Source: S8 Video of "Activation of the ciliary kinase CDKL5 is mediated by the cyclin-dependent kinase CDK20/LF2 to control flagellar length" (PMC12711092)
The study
The authors use the green alga Chlamydomonas reinhardtii and mouse cells to ask how the protein kinase CDKL5 is regulated and what it does in cilia and flagella. Chlamydomonas swims with two flagella. The lf5 strain carries the lf5-2 deletion, which removes the part of the CDKL5 gene encoding the kinase domain (expected null); two uncharacterised neighbouring genes are also deleted.

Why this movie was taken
It is one of several high-speed clips of single swimming cells used to examine flagellar waveform; companion clips show wild-type, rescued and other lf5 cells. This one shows one lf5 cell, untreated, in a single panel. Imaging is transmitted-light DIC, with no fluorescent marker, so the grey levels are optical contrast only. The methods give 1,000 frames per second for waveform recordings; whether this 151-frame file keeps every frame is not stated. No clock or scale bar is printed, and no pixel size is given for this clip.

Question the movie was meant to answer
How do the flagella of a swimming cell lacking CDKL5 move, what shapes do they take during the beat, and how do the two move relative to each other?

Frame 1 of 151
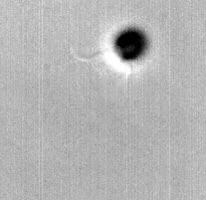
The system is a single *Chlamydomonas* cell and its two flagella. Each flagellum is a 9+2 microtubule axoneme in which dynein motors slide neighbouring doublets, and regulated sliding becomes a travelling bend. In wild type the pair usually beats as a breaststroke at roughly 50-60 Hz: a sweeping power stroke pulls the cell forward, then a bend running from base to tip draws each flagellum back with less drag. CDKL5 (LF5) is a flagellar kinase, and other work shows that its loss makes flagella too long, so it helps restrain length. The clip probes whether such flagella still form normal bends and stay coordinated, though the lf5-2 deletion also removes two neighbouring genes.

At this instant one flagellum reaches out sideways from the cell in a shallow S, with its distal part hooked back. It is therefore bent along its length, but a single frame cannot say whether this is a power or recovery stroke. Its exposed part is about one cell diameter long, and its base is lost in the bright optical edge of the body. The second flagellum is not resolved; a short spike elsewhere on that flank may be part of it, which would probably put the anterior end there. It could instead be out of focus, so its absence is not established.

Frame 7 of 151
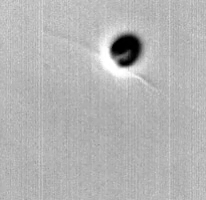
Both flagella are driving a power stroke, and the cell is pulled forward. The first flagellum swings back toward the cell's rear while its distal hook shortens and moves to the tip, leaving it almost straight. That is what the end of a recovery bend running off the tip should look like as dynein activity shifts to the opposite side of the axoneme. The second flagellum swings back on the other flank over the same frames, so the two are roughly in phase, as in a breaststroke. Between them the body advances about a quarter of its diameter.

The short spike noted earlier was this second flagellum, and the anterior end lies between the two rather than at the spike. The straightened flagellum now shows at least one and a half body diameters, which fits long flagella, though without a scale this is only suggestive. If every frame was kept, the sweep took about 6 ms. So far, this cell without CDKL5 still forms bends and coordinates its flagella.

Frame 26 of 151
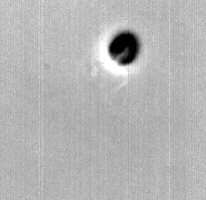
Both flagella have switched from the power stroke to recovery, folding so that they can be drawn forward with less drag. The second flagellum bends near its base from about frame 11, and by frame 13 has a tight hook there while the stretch beyond stays almost straight, about one and a half body diameters long, which strengthens the case for long flagella. As the bend moves outward, the distal part is drawn in and the hairpin becomes a loop ahead of the anterior end by frame 20. Dynein-driven sliding is probably switching sides progressively from base to tip. The first flagellum bends near its base at about frames 12-13 and folds against its own flank, so the pair stays nearly in phase, although the second may lead slightly and the two shapes differ.

The body edges forward, then slips back by about a seventh of its diameter, as expected where viscosity leaves no coasting. By now only flagellar fragments are visible, probably because the beat has left the focal plane. If every frame was kept, this recovery lasts about 15 ms, suggesting a slower beat than typical wild type.

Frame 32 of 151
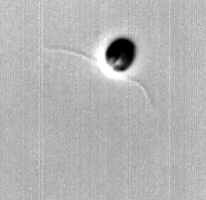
Both flagella finish recovery and start a new power stroke, pulling the cell forward again. The fragment beside the body at frame 26 unfolds into a kinked flagellum, extends sideways by frame 29, then sweeps rearward as a long, gentle arc. The other flagellum opens over the same frames, its bend moving away from the base while the distal part still points forward. The pair therefore re-enters the power stroke nearly in phase, although their curvatures differ. Dynein-driven sliding has probably switched sides again, starting near the base, while drag may help hold the distal parts back.

The body advances about a fifth to a quarter of its diameter, reversing the earlier slip. The return of nearly continuous flagella supports the idea that recovery took them partly out of focus. One beat appears to take roughly 25-30 frames; at 1,000 frames per second, if none were dropped, that would be about 35-40 Hz, below typical wild type. This cell lacking CDKL5 can thus restart a coordinated breaststroke.

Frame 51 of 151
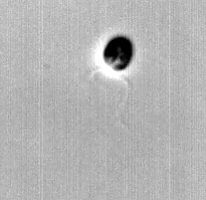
Both flagella finish the power stroke, then fold into a second recovery. One turns forward at its base by about frames 35-36 and its partner by about frames 37-38, a lag of roughly two frames. By frame 38 each has a sharp bend near its base while the stretch beyond still lies out to the side or toward the rear. The bends then move outward and pull these distal parts in, so that by frame 45 both flagella are curled ahead of the anterior end. They reopen unequally: one reaches forward in a faint wavy line, while only a short arch of the other is seen, perhaps because it is out of focus.

At frame 36 one flagellum can be traced for about 2.4 body diameters, stronger evidence for long flagella; extra length probably lets the recovery bend close into a loop.

The body advances about a sixth of its diameter by frame 37, then slips back slightly more, cancelling that gain. The folding sequence repeats that of frames 11-26 about 25 frames later, so this mutant's bend cycle is regular, near 40 Hz if every frame was kept.

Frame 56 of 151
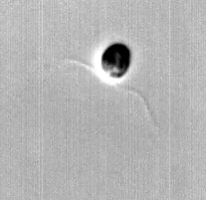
Both flagella begin a third power stroke, and the cell is pulled forward again by about a fifth of its diameter, more than making up the last slip. The body speeds up over the first few frames as the flagella open sideways, as expected if thrust grows when more of each axoneme is pushed broadside against the water.

The flagellum seen only as a short arch at frame 51 extends into a long, shallow curve with just its faint tip still hooked, which supports the out-of-focus explanation. In its partner the bend moves away from the base while the distal part keeps pointing forward. The proximal parts now lie almost in line on opposite sides of the anterior end, so the pair is probably synchronised at the base and differs mainly in how far the bend has travelled.

This matches frames 26-32 about 25 frames earlier, so without CDKL5 the bend cycle still repeats reliably.

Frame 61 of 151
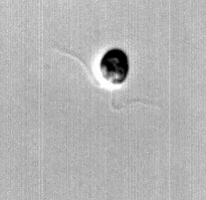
Both flagella pass from power stroke to recovery, and the switch starts at the base while the distal parts are still sweeping rearward. In the flagellum that had kept its distal part pointing forward, the basal stretch turns forward from about frame 58. By frame 61 it makes a sharp bend, with the rest extended sideways in a shallow S. Each axoneme thus carries opposite bends at once, probably because dynein-driven sliding has reversed near the base before the previous bend has left the tip.

Its partner keeps sweeping back along the flank and shows a basal curve only around frames 60-61. This slightly weakens the idea of close basal synchrony, although the bright body edge may hide an earlier bend.

The body advances about a sixth of its diameter, mostly by frame 59, then nearly stalls, probably as forward-moving basal segments offset the remaining distal thrust. The S-shaped flagellum traces about two body diameters, again consistent with long flagella.

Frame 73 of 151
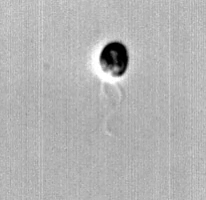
Both flagella carry out the recovery stroke, passing each bend outward while the distal part is pulled in close to the cell's axis. The leading flagellum's sharp bend narrows into a U by frame 65, then travels away from the anterior end as an open loop by frames 67-69. Its partner shows a clear basal bend only around frame 63 and draws its distal part up along the flank by about frame 67, a lag of a few frames. The pair is thus coordinated but offset, supporting the doubt about close basal synchrony.

The body holds still until about frame 63, then slips back steadily by about a fifth of its length, probably because forward-moving flagella push water ahead of the cell.

By frame 73 the basal parts bow apart, while a faint hooked tip lies about one and a half body lengths ahead. Its owner is unclear because the flagella overlapped at frame 71. The sequence again repeats about 25 frames after the previous recovery.

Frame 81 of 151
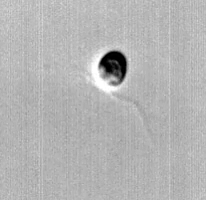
Both flagella begin a fourth power stroke, pulling the cell forward by about a quarter of its length. The body barely moves until frame 76, then speeds up as the basal parts swing out to either side. Thrust thus builds as more of each axoneme moves broadside, probably after dynein-driven sliding has reversed near the base.

The hooked tip at frame 73 probably belongs to the more visible flagellum, since by frame 74 a faint S joins them. This flagellum forms a shoulder near the body by frames 76-78 while its distal part still points forward. The shoulder then moves outward and opens, leaving a gently curved flagellum about two body lengths long by frame 81, again consistent with long flagella.

Its partner arches outward on the other flank over the same frames, but only fragments remain beside the body by frame 81, probably because it is partly out of focus. The two basal parts bow apart almost symmetrically at frames 75-76, so the stroke starts nearly in phase; beyond that its phase is hard to judge. The roughly 25-frame cycle persists.

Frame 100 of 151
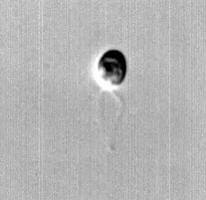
Both flagella finish the fourth power stroke and go through another recovery. In the clearer flagellum the basal stretch has turned forward by frame 84 while the rest still reaches out sideways, so the bend again starts at the base, probably because dynein-driven sliding reverses there first. The bend becomes a U by frame 87, then moves outward as a hairpin and curled loop by frames 91-94, drawing the distal part close to the cell's axis. Its partner is fainter, but a basal hook emerges beside the anterior end at frames 87-88 and moves outward behind the first bend, with its distal part still lying back along the flank. It therefore starts recovery about four frames later.

The body advances about a fifth of its length by frame 87, slowing once the basal bend forms, then slips back slightly more as the flagella move forward. Combined with the preceding advance, the full beat still gains roughly a fifth of a body length.

By frame 100 the basal parts bow apart with a faint apparent tip far ahead, nearly repeating frame 73. The roughly 25-frame cycle therefore persists without CDKL5.

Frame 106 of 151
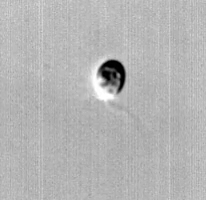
Both flagella begin a fifth power stroke, pulling the cell forward by a little over a quarter of its length. The body creeps until frame 102, then gains speed as the basal parts swing outward, so thrust again grows as more of each axoneme moves broadside, probably after dynein-driven sliding has reversed near the base. In the clearer flagellum, the shoulder close to the body moves outward while the distal part keeps pointing forward, then opens into a faint, shallow curve by frame 106. At frame 101 its distal part reaches toward the far tip seen at frame 100, so that tip probably belongs to it.

The partner arches out at frame 101 to mirror it, then swings toward the flank, leaving only a short basal hook by frame 103 and almost nothing by frame 106. The near-symmetrical start suggests that the pair enters the power stroke almost together. The partner's similar fading in both beats suggests a beat plane tilted to focus, perhaps because the cell is slowly rolling. The roughly 25-frame cycle holds.

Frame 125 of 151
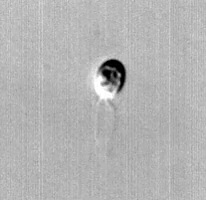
Both flagella complete the fifth power stroke and carry out another recovery, and this time both bends can be followed clearly. In the clearer flagellum, a sharp basal bend forms by frame 108 and becomes a U by frame 112. Its partner shows a basal hook only from frames 110-111, and at frame 112 that hook reaches about half as far from the body. By frame 115 the two bends sit one beyond the other, moving outward at similar rates, so dynein-driven sliding probably switches similarly in each axoneme but a few frames later in the partner. The same flagellum lagged in the previous recovery, so the offset looks persistent.

The body advances about a fifth of its length, mostly by frame 109, then slips back as far by frame 122 as the folded flagella move forward. It then stalls while both basal parts bow apart and the distal parts point forward, matching frames 73 and 100. The basal parts are closer together than at frame 100, as expected if the beat plane is turning away from face-on. The bend cycle thus remains near 25 frames, with a small phase offset but preserved coordination.

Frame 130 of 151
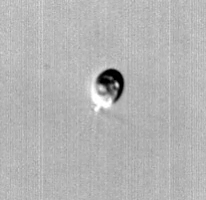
Both flagella begin a sixth power stroke, and the cell moves forward by about a quarter of its length. The body only creeps between frames 125 and 126, then gains speed through frame 130 as the basal parts spread. Thrust is again building as more of each axoneme turns broadside to the water, probably after dynein-driven sliding has reversed near the base.

One flagellum makes a shoulder near the body by frame 127, which opens into a faint stretch reaching obliquely sideways by frame 130. Its partner's basal part shortens to a stub, then a compact knob by frames 129-130, with hardly any distal part traceable. The knob is probably that basal bend seen partly end-on, so relative phase is uncertain. The internal pattern of the body also shifts gradually, which fits slow rolling of the beat plane, although a focus change could contribute. Wild-type cells also roll as they swim.

The roughly 25-frame cycle is maintained without CDKL5.

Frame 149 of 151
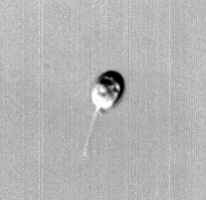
Both flagella complete the sixth power stroke and another recovery, but the beat is now seen nearly edge-on. The cell advances by about a fifth of its length, mostly by frame 133, although hardly any flagellum is traceable; the sweep is probably running close to the line of sight. The knob at the anterior end separates as a compact spot by frames 132-134, then moves steadily outward and becomes the far end of a narrow loop by frames 135-138. It therefore marks a flagellum turning through focus end-on, and in recovery that turn is the bend travelling from base to tip.

The narrow loop lengthens forward to about one body length by frame 146. Forked ends at frames 139-143 may be the two bends slightly offset, as in the previous recovery. The body meanwhile slips back nearly all it had gained, then stalls.

By frame 149 a single thin line reaches more than one body length forward, whereas the basal parts bowed apart at frame 125. Overlapping flagella in a rotated plane would explain this and, with the shifting internal pattern, strengthen the case for rolling. The roughly 25-frame cycle persists without CDKL5.

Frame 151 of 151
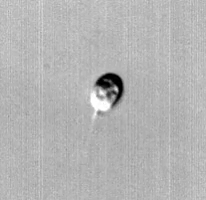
Both flagella are probably beginning a seventh power stroke, because the cell moves forward again after its stall, by about a fifteenth of its length in two frames. The thin line ahead of the anterior end fades from its distal part at frame 150, and by frame 151 only a short basal stub stays clear, with a barely visible trace beyond. Axonemes cannot shorten that fast. More likely the overlapping flagella are separating toward and away from the viewer as their basal parts swing open, carrying most of their length out of focus. The body's interior stays sharp, which argues against a general focus shift and supports a beat plane rotated by rolling. The opening bends themselves cannot be seen.

The forward movement restarts on the same roughly 25-frame schedule as before. Across the clip, this single cell without CDKL5 keeps a regular, coordinated breaststroke with long flagella and a small phase offset. Whether its waveform or frequency truly differs from wild type needs more cells and a confirmed frame rate.

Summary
A *Chlamydomonas* cell swims by turning dynein-driven sliding of axonemal microtubules into bends that travel from the base to the tip of each flagellum. This lf5 cell ran about six beats, each 24-25 frames long; the whole clip lasts about 150 ms if every frame was kept at 1,000 per second.

In each power stroke (for example frames 26-32, 76-81 and 101-106), both flagella swept rearward and the body sped up. New bends then formed near the bases (frames 36, 60, 84 and 108) and moved outward, and the flagella folded ahead of the cell. The body slipped back during each recovery, as expected where viscosity prevents coasting, and often lost about half its advance. Each beat gained about a fifth of a body length in the middle of the clip and more near its end. Net progress was about 1.3 body lengths in the image plane.

From about frame 130 the beat was seen nearly edge-on, probably because the cell rolled, so the last cycle is read mainly from body motion and one narrow loop.

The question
The movie answers partly. The flagella of this cell beat as a regular breaststroke, both sweeping rearward together and then both folding. Their shapes run from long shallow arcs (frames 32, 81), through a sharp basal bend with a gently curved or almost straight outer part (frames 13, 38), to U-bends, hairpins and loops (frames 20, 65-69, 87-94). The same flagellum started recovery later in beat after beat: by about two frames near frame 36 and three to four near frames 60, 85 and 109. The pair looked closest to symmetrical as the power stroke began (frames 75-76, 101), and it stayed coordinated.

Focus loss hides full outlines in many frames, and phase is hard to read after frame 130. One cell cannot show what CDKL5 loss changes, especially as two neighbouring genes are also deleted. For scale, the companion wild-type cell repeats its beat every 21 frames with flagella about one body diameter long, and the rescued cell every 22-23 frames.

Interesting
1. Slow beat with long flagella. Traced lengths of about 2 to 2.4 body diameters (frames 36, 81) go with a cycle a few frames longer than in the wild-type and rescued clips. Extra drag is one possible cause, but isolated, reactivated axonemes beat at a frequency independent of their length, including long lf4 ones (PMC12709253), so length alone may not explain it. The frame period is firm; its conversion to Hz and one cell per strain are the weak points. Beat frequency could be measured as lf5 flagella regrow through wild-type length.

2. A lag between the flagella. The lag is repeatable and confined mainly to the start of recovery. In wild type, the flagellum nearer the eyespot also begins recovery slightly ahead, by about a twentieth of a beat, and synchrony is weakest at that transition (PMC3973360). The lag here, a tenth of a beat or more, looks larger, but tilt and the bright body edge could exaggerate it. Tracking both flagella with the eyespot identified, in lf5 and rescued cells, would test this.

3. Rolling and a turning path. The spacing of the basal parts at matching phases shrank from about three quarters of a body length (frame 75) to two fifths (frame 125), and then to overlap (frame 149), while the heading curved by tens of degrees. Wild-type cells roll at 1-2 Hz because their beat is not planar (PMC7617974). A quarter turn within these 75 frames would be faster, about 3 Hz, but tilting of the cell probably contributes. Confidence is low to moderate; three-dimensional tracking would settle it.

